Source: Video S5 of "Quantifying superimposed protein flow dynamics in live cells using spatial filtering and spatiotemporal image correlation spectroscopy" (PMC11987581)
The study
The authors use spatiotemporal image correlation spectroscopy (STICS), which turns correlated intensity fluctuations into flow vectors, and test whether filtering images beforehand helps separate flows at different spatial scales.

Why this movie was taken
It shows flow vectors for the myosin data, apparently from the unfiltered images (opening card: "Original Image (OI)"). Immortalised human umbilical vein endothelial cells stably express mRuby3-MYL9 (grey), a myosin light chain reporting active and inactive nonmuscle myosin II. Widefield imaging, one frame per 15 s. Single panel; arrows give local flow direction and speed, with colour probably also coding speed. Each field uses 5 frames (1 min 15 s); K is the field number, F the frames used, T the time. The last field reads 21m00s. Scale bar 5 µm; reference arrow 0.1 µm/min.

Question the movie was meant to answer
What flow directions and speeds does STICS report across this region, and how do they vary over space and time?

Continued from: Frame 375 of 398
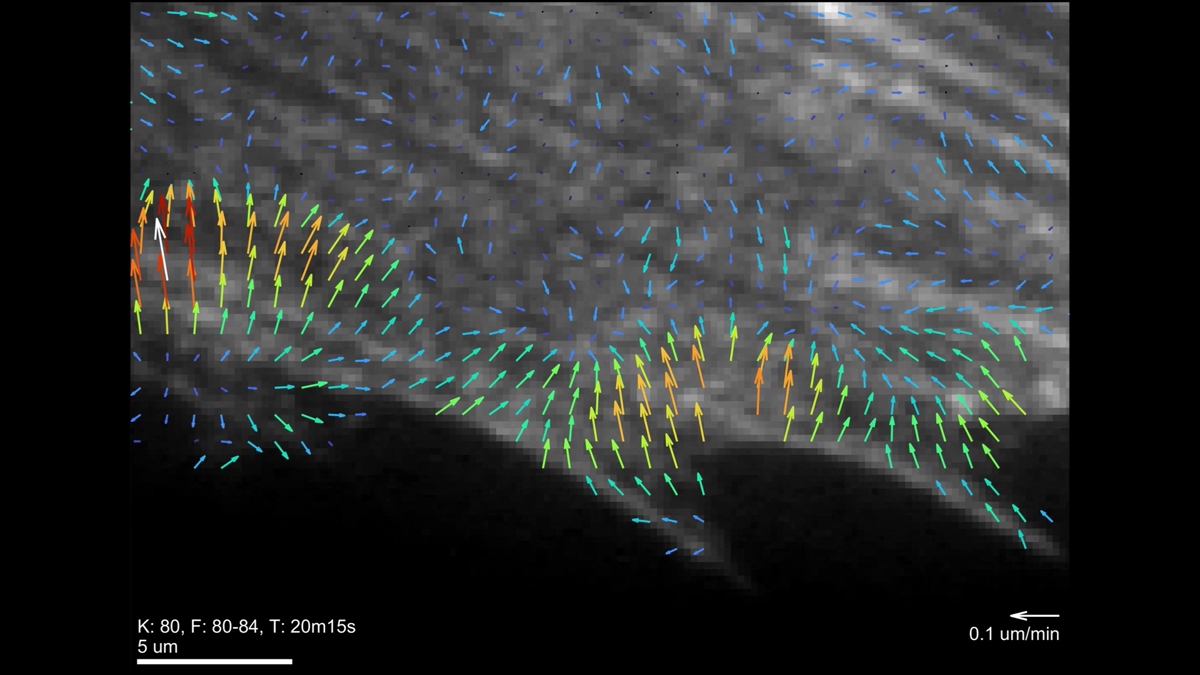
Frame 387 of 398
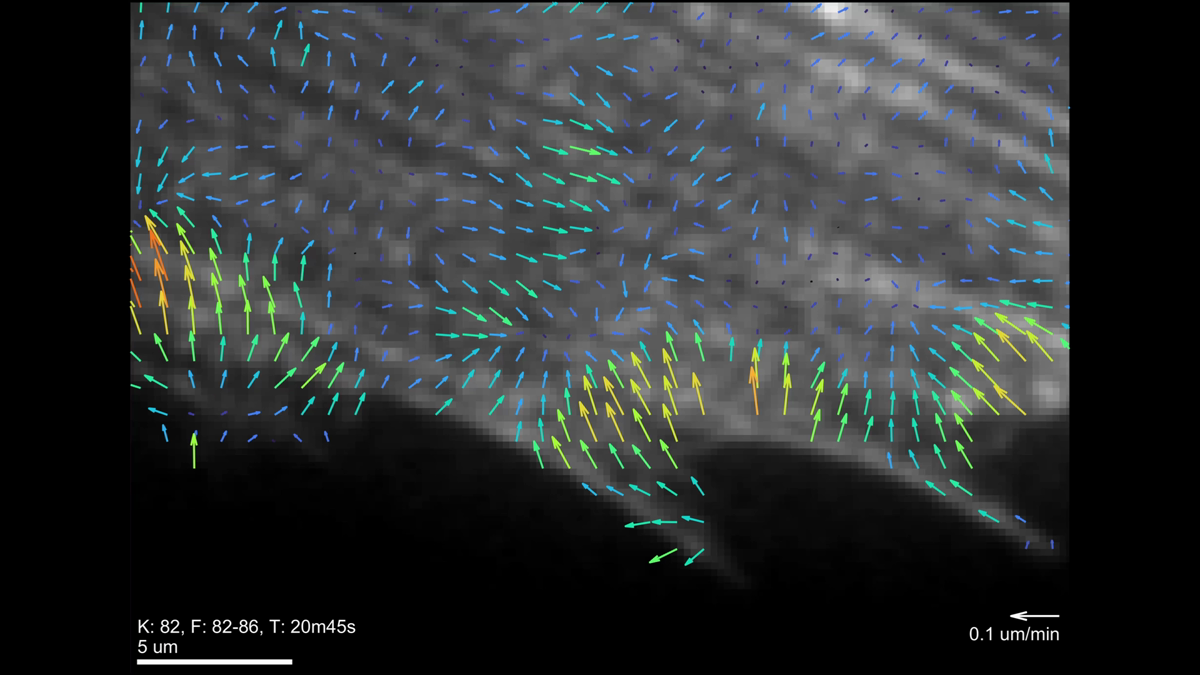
The cell's withdrawal now reaches the outer rim of the edge patch. There, sideways or incoherent vectors turn mostly inward by 20m45s, fitting collapse of the weakly supported fringe over this window (about 20m15s–21m15s), though vectors over the dim fringe remain the least reliable. Vectors farther in stay fast at 20m30s, then reach about 0.11 µm/min at most and veer away from the pointed corner, as the patch's spots also do. Behind it, meshwork vectors increasingly run along or toward the edge, but no myosin band builds there.

The central meshwork again shows a coherent stream, up to about 0.06 µm/min and heading obliquely toward the notch, like a weaker one around 19m00s. Its speckles do not travel with it: over the last minute they creep slowly inward and away from the corner. The stream points up a brightness slope, from meshwork that lost myosin toward a zone inward of the notch that has gained about a quarter since 18m00s. Accumulation there, by assembly or exchange, is the simpler reading, and local contraction is unsupported.

The notch holds near 0.08–0.09 µm/min and the far flank changes little, while the inner bundles are almost still. Only two of five images are new.

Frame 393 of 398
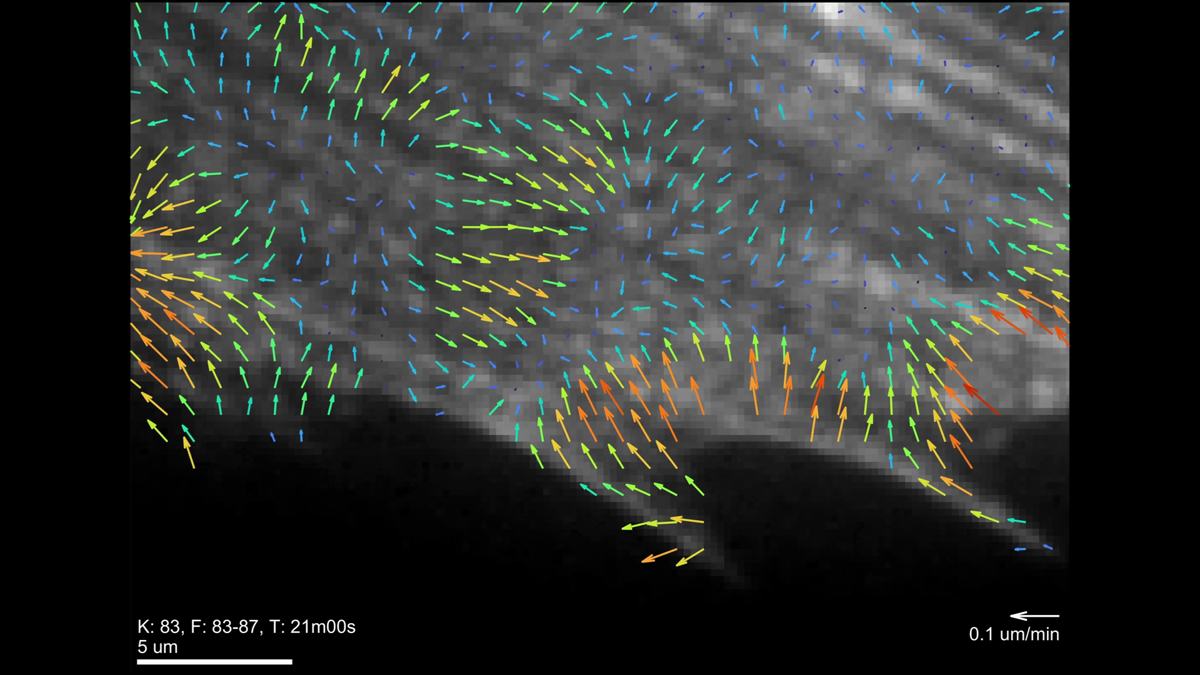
Reported flow in the meshwork now parts from a nearly still area, toward the edge patch on one side and a convergence zone inward of the notch on the other. The stream seen at 20m45s broadens, peaks at about 0.07 µm/min and meets opposing flow there. The zone it points to is also the one gaining myosin, so the images show accumulation, but not filaments travelling in: the stream's speckles still creep slowly inward and away from the notch. Uneven assembly and loss of myosin explain both facts, and the divergence need not mean that the meshwork is pulled between two tense regions.

Patch vectors slow from about 0.11 to 0.08–0.09 µm/min and turn along the edge, away from the pointed corner, the direction in which its spots also drift. The fringe's vectors remain inward and more aligned, consistent with its continued withdrawal. Both concave margins keep moving inward at about 0.08–0.1 µm/min; arrow colours seem rescaled here, so they do not show acceleration.

The inner bundles stay almost still across their width, unlike the margins, so drift alone is unlikely. This last field (about 20m30s–21m30s) adds only one new image, so whether the reported meshwork flow persists is unknown.

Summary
Nonmuscle myosin II tensions the endothelial edge through bundles and a finer meshwork; MYL9 marks folded, inactive motors as well as filaments. From 17m00s the long bundles kept their courses but crept inward with the meshwork at about 0.2 µm/min, nearly stopping by 19m30s; the meshwork then resumed at 0.1–0.2 µm/min while the bundles barely moved. The edge cable between patch and corner stayed within about 0.1 µm, so this resembles retrograde flow from a standing edge. Small whole-image shifts contribute.

Myosin was also redistributed. The edge patch lost about a quarter of its signal from 18m00s to 21m00s and the meshwork behind it a similar share, mostly by 19m30s, while the meshwork inward of the notch gained about a quarter. One cluster outlasted its dimming surroundings, then faded from 19m30s.

The margin extended and withdrew in different places. The web behind the corner drew back about 1 µm by 18m15s and nearly 2 µm by 21m00s. A nub and faint fringe extended beside the patch until about 19m30s; the fringe withdrew from 19m45s. Actin protrusion competing with actomyosin tension could explain this, but neither actin nor force was measured.

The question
The movie answers partly. STICS reports roughly 0–0.13 µm/min: fastest at the edge patch and concave margins, slowest over much of the meshwork and the inner bundles. The concave margins point inward throughout, while reported patch flow goes from along the edge to outward (17m45s beyond the rim, strongest at 19m00s) to inward from about 20m00s (frames 315, 345, 393).

These are not simply myosin velocities. Bundles and margins have the right direction but are understated several-fold. Over the meshwork, vectors are near zero or opposed although its speckles creep inward. The patch's outward flow and the late notchward stream are not followed by the spots there; they follow where brightness is lost and gained. In the study's own versions of these fields filtered to fine structure, bundle vectors point inward until about 18m45s and fade by 19m30s, without a strong outward patch flow at 19m00s or the notchward stream at 21m00s. Successive windows share four of five images, and colour scales change between fields.

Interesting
1. The patch margin switches from extension to withdrawal within minutes while nearby concave margins keep retracting. Adhesion may decide locally which stretches persist. Sure of the switch, which the fringe outline shows; unsure of the cause. Image actin, paxillin and myosin together, then inhibit Arp2/3 or ROCK.

2. Myosin leaves the patch and accumulates inward of the notch without visible streaming between them. Disassembly, exchange through the unassembled pool and reassembly may outweigh transport. Fairly sure of the redistribution, less of the mechanism, since focus tilt could contribute. Test with TIRF of single filaments, photoconversion or FRAP, and STICS on simulated in-place brightness changes.

3. Inward creep of bundles and meshwork nearly stops around 19m30s, when the margins' retraction also slows. This may mark a brief force balance. Moderately sure, since image jitter is of similar size per step. Record longer with fixed beads as a reference, a RhoA or phospho-MLC readout and traction forces.

